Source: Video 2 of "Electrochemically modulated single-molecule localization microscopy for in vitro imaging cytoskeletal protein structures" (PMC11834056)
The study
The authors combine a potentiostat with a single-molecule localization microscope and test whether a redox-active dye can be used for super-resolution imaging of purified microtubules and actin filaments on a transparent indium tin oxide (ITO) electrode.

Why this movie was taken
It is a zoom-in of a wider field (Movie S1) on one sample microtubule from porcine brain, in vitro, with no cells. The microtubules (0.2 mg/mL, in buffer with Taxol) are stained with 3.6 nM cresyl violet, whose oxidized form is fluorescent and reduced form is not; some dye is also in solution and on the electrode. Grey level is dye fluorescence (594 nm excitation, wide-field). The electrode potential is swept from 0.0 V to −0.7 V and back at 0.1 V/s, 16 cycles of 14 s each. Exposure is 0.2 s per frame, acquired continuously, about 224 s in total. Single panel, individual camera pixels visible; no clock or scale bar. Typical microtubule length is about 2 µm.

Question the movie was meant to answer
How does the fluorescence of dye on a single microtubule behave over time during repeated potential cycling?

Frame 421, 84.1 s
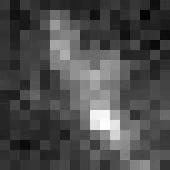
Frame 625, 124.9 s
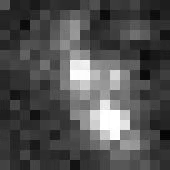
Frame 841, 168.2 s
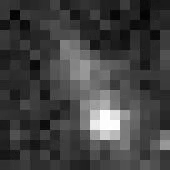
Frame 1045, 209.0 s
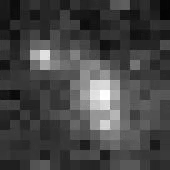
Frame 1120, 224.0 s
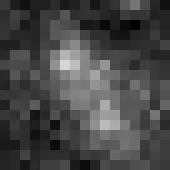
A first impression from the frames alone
One persistent emitter is dimmer in the dark phase and brighter in the bright phase: graded rather than on/off modulation. Seen: a compact site is lit at 134.3 s while most of the lattice is dark, and the same site is much brighter at 140.7 s in the following bright phase. The notes report that it persisted from about 132 s and vanished within a second near 143.5 s. Inference: abrupt disappearance suggests one or very few dyes, but the brightness seems to follow potential gradually. A single dye redox-cycling much faster than the 0.2 s exposure would show its time-averaged oxidized fraction as intermediate brightness, which would give a single-molecule redox titration. Alternatives are several dyes reoxidizing at one diffraction-limited site, or potential-dependent quenching without electron transfer.

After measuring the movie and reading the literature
Glowing spot barely follows the electrode voltage
One bright spot on a dye-stained microtubule seemed to brighten gradually with electrode voltage, but once the surrounding glow is removed its own brightness is about the same before and after the voltage turns the other dye back on, then jumps to about twice that and goes out.

Cresyl violet on microtubules fluoresces when oxidised and goes dark when the electrode reduces it. The first reader saw one compact spot stay lit while the rest went dark, then look brighter as the rest returned, and proposed a single dye whose time-averaged oxidation follows the voltage.

The spot is real. It appears at 131.6-132.0 s near -0.56 to -0.60 V, stays lit through -0.70 V and is gone by 144.0 s. It is also in Movie 1, the wider view of the same recording.

The graded rise is not supported. In the bright phase the spot sits on returning lattice dye and background. Fits that include both give 585, 552, 510 and 551 in successive windows from 131.9 to 139.7 s, while the background rose from 2.5 to 43. The bright/dark ratio is 0.95, with an interval of 0.73-1.17 because only 11 dark and 6 bright frames contribute. Injected emitters gave 0.94 when constant and 1.75 when graded by 1.8. A change of about 20% in this one spot is therefore not excluded.

With the paper's formal potential, an ordinary one-electron dye would be almost fully reduced where this spot turned on.

The spot does brighten later, in a step of about 1.85 near 140-141 s, then goes off within 0.8 s. A second nearby emitter is my preferred inference. A level change in one dye, or lattice variation, remains open because pixels are clipped and cycles vary.

In Movie 1, I selected persistent spots on half the frames and measured on the other half: 233 events gave a mean bright/dark ratio of 1.05 (1.00-1.09). Injections of 1.0, 1.4 and 1.8 returned 1.01, 1.33 and 1.66. Against a strictly constant brightness, 38 of 233 events exceeded 1.5, those on dim surroundings averaged 1.14, and there was a bump on the reducing sweep that constant injections lack. So persistent spots in this recording are on average nearly, not exactly, independent of potential. The actin movie could not be tested: its control failed. Cause and molecule number are untested.

The paper already says some dye stays oxidised at the lowest potential, shows abrupt plateaus for single cresyl violet and counts more emitters at high potential. None of Figs. 1-5 or S1 plots brightness per spot against potential. The finding is ordinary on/off dye that escapes reduction, with added background mimicking graded modulation.

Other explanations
1. Fast redox averaging in one dye. With E0 -0.331 V (paper) the one-electron oxidised fraction is about 1e-4 at -0.56 V and 6e-7 at -0.70 V, yet the spot appears and stays lit there. This assumes the bulk E0 holds at the site; a shifted E0 would still predict a change along the sweep, which is not seen. About 0.02-0.03.
2. Potential-dependent quenching without electron transfer. A large smooth change is excluded; a weak one is not (main-spot interval 0.73-1.17; population 1.05, 1.14 in dim surroundings). About 0.05 as the main cause.
3. Several dyes reoxidising at one site. Could give the late step; not needed for 137.6-139.7 s.
4. One dye changing brightness level at about 140 s. Both levels being lost within 0.8 s favours this, or joint reduction near -0.38 V; the wider late spot (about 1.1 px) favours a second source, but two-emitter fits do not settle on stable positions. About 0.25.
5. Lattice variation in the late rise. Same-phase SD between cycles is 20-45, and 41-48 at 142.0-144.0 s. By the plain excess alone the late rise is small in Movie 2 (101-127) though larger in Movie 1 (up to 156 at 143.2 s). About 0.2.
6. Display clipping and compression. No repeated frames; the spot is found in Movie 1. Clipping limits late heights.

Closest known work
PMC11834056 (source, opened): nearest. It reports dye staying fluorescent at the lowest potential, emitter number changing with potential, and on/off plateaus of single cresyl violet. What is left: a per-spot brightness check across the cycle (1 spot plus 233 Movie 1 events), which supports the paper's on/off picture.
PMC12226343 (opened, keyword passages): electrochemical modulation of other dyes between bright and dim states for colour unmixing; image-level signal in the passages read.
PMC13110775 (opened, keyword passages): EC-STORM of Alexa 647 and CF680; potential sets emitter density and ON time; no per-emitter brightness test in the passages read.
Earlier cresyl violet single-molecule spectroelectrochemistry (source refs 19, 20, 25) was not found in the open collection and not read; it may already contain this result.

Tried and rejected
Free-width single-frame fits are unstable in the bright phase; two-emitter fits gave modest gains and inconsistent positions. The 140.0 s frame (A = 1964, nine clipped pixels) was treated as an outlier. The first population ratio, 0.985 from 174 events, used the same frames for selection and measurement and is replaced by the split-half 1.05 from 233 events; without the split it is 1.01 (255 events). Unsaturated events only: 1.04 (0.99-1.10, n = 195). Movie 5 failed its own positive control: constant injections 0.75, graded 1.8x 1.17, so its result is not used. Spot turn-off against reduction potential was not tested.

